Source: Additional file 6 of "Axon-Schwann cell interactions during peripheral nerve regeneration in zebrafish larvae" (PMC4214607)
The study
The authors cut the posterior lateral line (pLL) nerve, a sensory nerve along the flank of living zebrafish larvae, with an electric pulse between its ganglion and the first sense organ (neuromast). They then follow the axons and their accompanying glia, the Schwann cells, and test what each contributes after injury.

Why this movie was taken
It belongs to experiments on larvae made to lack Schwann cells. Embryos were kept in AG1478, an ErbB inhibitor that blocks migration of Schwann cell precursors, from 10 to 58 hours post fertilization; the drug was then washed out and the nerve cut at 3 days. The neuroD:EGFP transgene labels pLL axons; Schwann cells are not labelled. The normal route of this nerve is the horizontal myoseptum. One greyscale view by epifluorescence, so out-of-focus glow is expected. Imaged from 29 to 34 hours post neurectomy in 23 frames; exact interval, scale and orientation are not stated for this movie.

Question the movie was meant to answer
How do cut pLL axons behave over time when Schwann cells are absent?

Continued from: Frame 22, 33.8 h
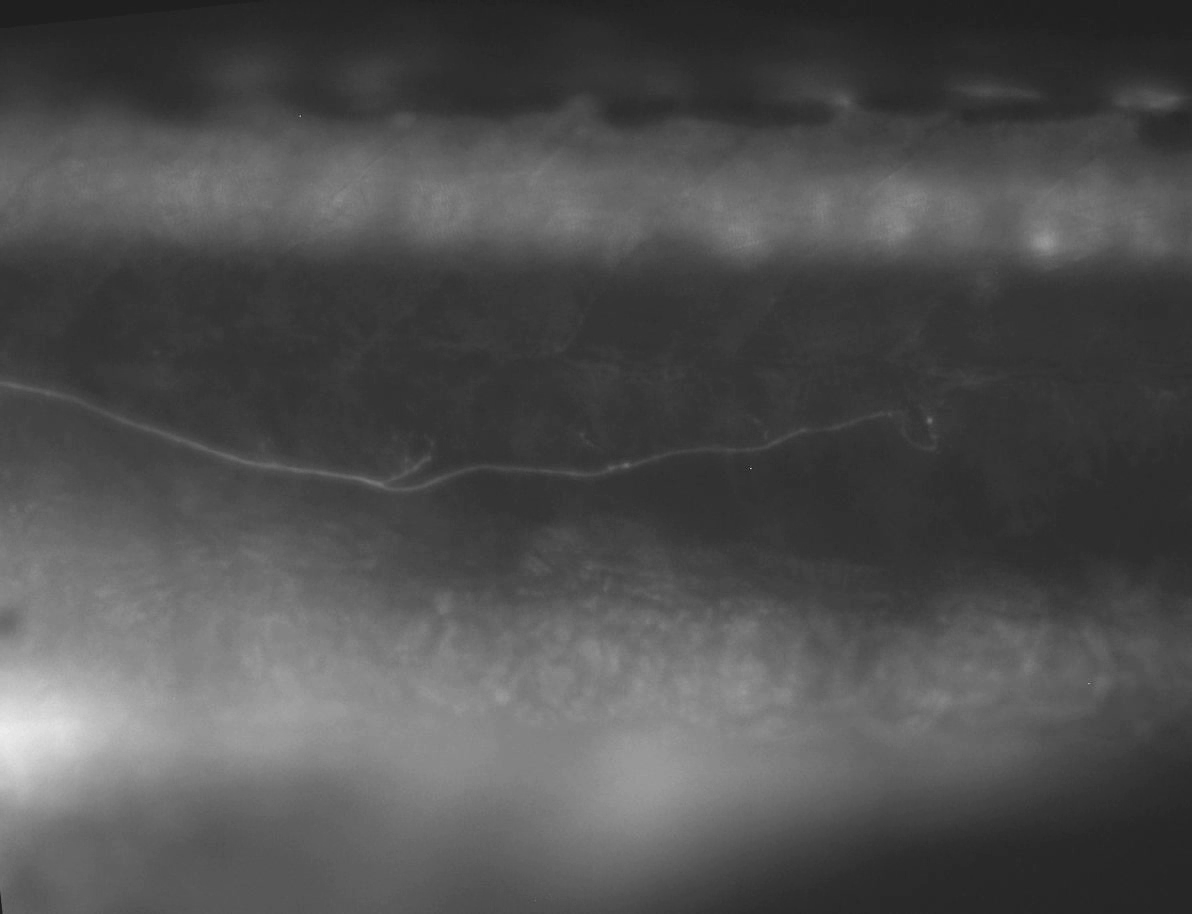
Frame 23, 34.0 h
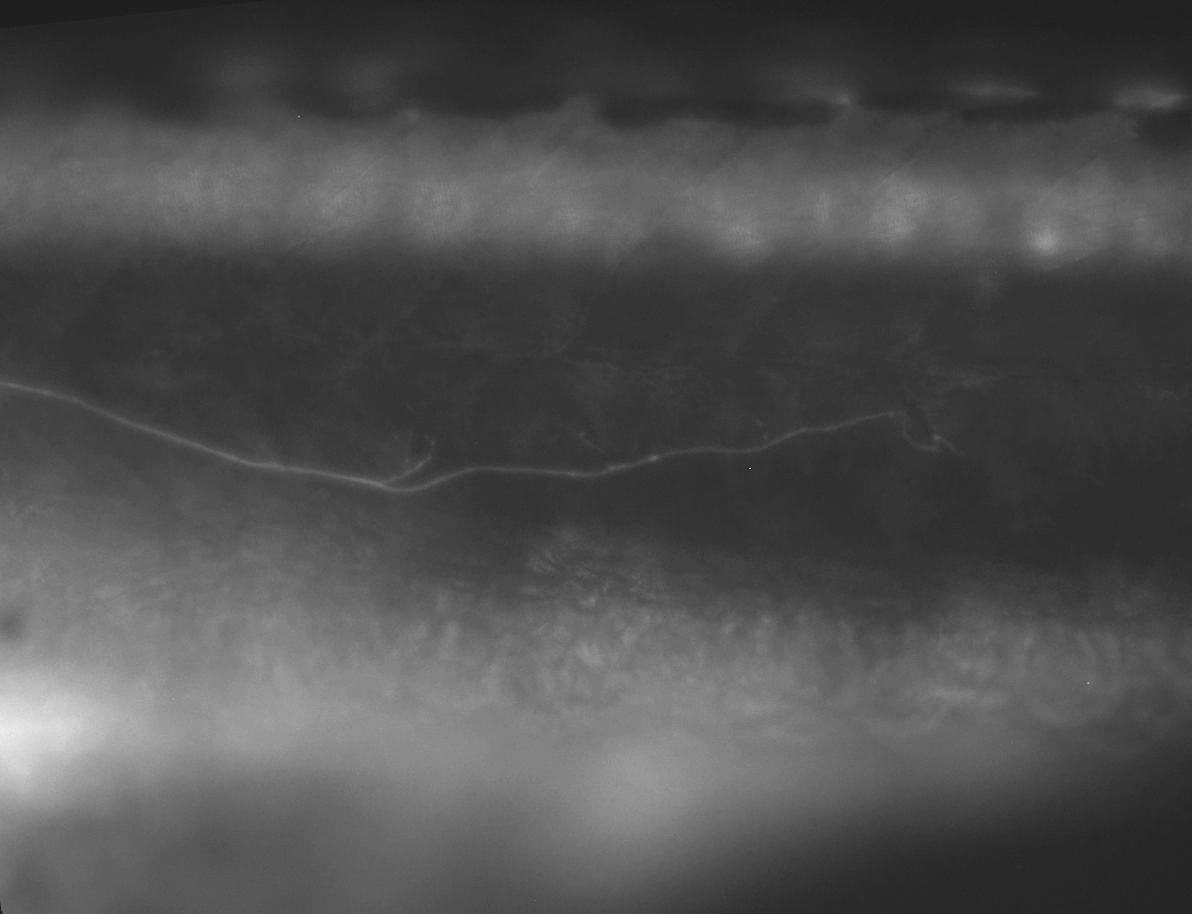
The leading axon has broken its stall by abandoning the dorsal hook and trying a new heading. The bright bead on the far side of the segment boundary is gone, and a short, faint process now points tailward and ventrally from a bright spot near the base of the hook, reaching slightly farther tailward than the axon has been before. The growth cone has probably collapsed on one side and re-extended on the other, again away from the presumed myoseptum.

On the shaft, the brighter of the two beads has moved tailward by about a sixth of a body segment in one step, while the fainter one at the branch point stays put. The pace resembles that of the weaker swelling that seemed to travel the same stretch about an hour and a half earlier. That favours a repeated event, such as packets of cytoplasm or slowly moving cargo, but a second growth cone using the first axon as its track is still possible. A follower would mean that axons can guide one another without glia.

The tangle's spur and the shared bundle are unchanged. Over these five hours, then, axons lacking Schwann cells extend, branch and retract vigorously but do not visibly regain their normal route.

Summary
Posterior lateral line axons normally run along the horizontal myoseptum with Schwann cells, which help cut axons find their old path. In this larva, treated so that it should lack Schwann cells, neuroD:EGFP axons had already regrown by 29.0 h, but along a bundle sloping ventrally to about two thirds of a body segment below the presumed myoseptum, with a dorsal branch, a tangled fascicle and a leading axon that turned back.

The leading axon then sent a new process tailward from its bend and split at its end by 30.4 h. By 31.7 h its arms had formed a small loop and its tip had reached an oblique line, very probably a segment boundary. There it turned dorsally, reversed, and by 33.1 h had bent round and crossed the line ventrally. It then hooked back dorsally along the far side, and by 34.0 h had dropped that hook and was trying another heading. Meanwhile side branches and the loop shrank or faded, partly with focus, while the main shaft lasted. Growth thus proceeded by extension, trial branching and pruning.

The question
Cut axons with Schwann cells absent regrow and stay motile, but they wander, branch, loop and turn back, and do not visibly return to the myoseptum. The movie answers this partly. From 29.0 to 31.7 h the tip gained about 1.6 segments tailward, in bursts, and climbed close to the presumed myoseptum; from 31.7 to 34.0 h it gained under half a segment and turned away. Net progress stays tailward, so direction is not wholly lost. The movie itself shows no control, glial labelling, the cut or the departure from the normal route, which came before 29 h. In the paper's movie with labelled Schwann cells (Additional file 3) axons cross the gap in a straight line; in another treated larva (Additional file 7) an axon extends and then retracts. Other work agrees that the nerve fails to regrow completely without these glia [PMC7957880]. One larva over five hours cannot prove that missing glia cause the errors, or exclude later correction.

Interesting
First, the leading axon slows about threefold once it meets the oblique line, forks there, and then bends down one side and up the other. Segment boundaries may act as checkpoints where matrix changes and glia normally help. I am fairly sure of the slowing and of the boundary, not of the cause. Labelling boundaries and muscle, and comparing tip speeds with and without Schwann cells, would test it.

Second, a bright swelling leaves the older branch point at about 33.5 h and travels tailward by 34.0 h; a weaker one seems to cover the same stretch at the same pace from 32.4 to 32.9 h. Repetition favours packets of cytoplasm or slow cargo, but followers could also come one after another, which would mean axons guide one another without glia. Confidence is low. Mosaic labelling of single neurons in two colours, with faster imaging, would separate these.

Third, the tangled fascicle, with its ring and fine inner threads, resembles arbors on sense organs in the paper's other movies, and in Additional file 7 the axon also dips ventrally beneath such an organ. It may therefore be attempted reinnervation rather than misguidance, and its later shrinkage the loss of that contact. No organ is labelled here, so this is a guess; a hair-cell marker would settle it.

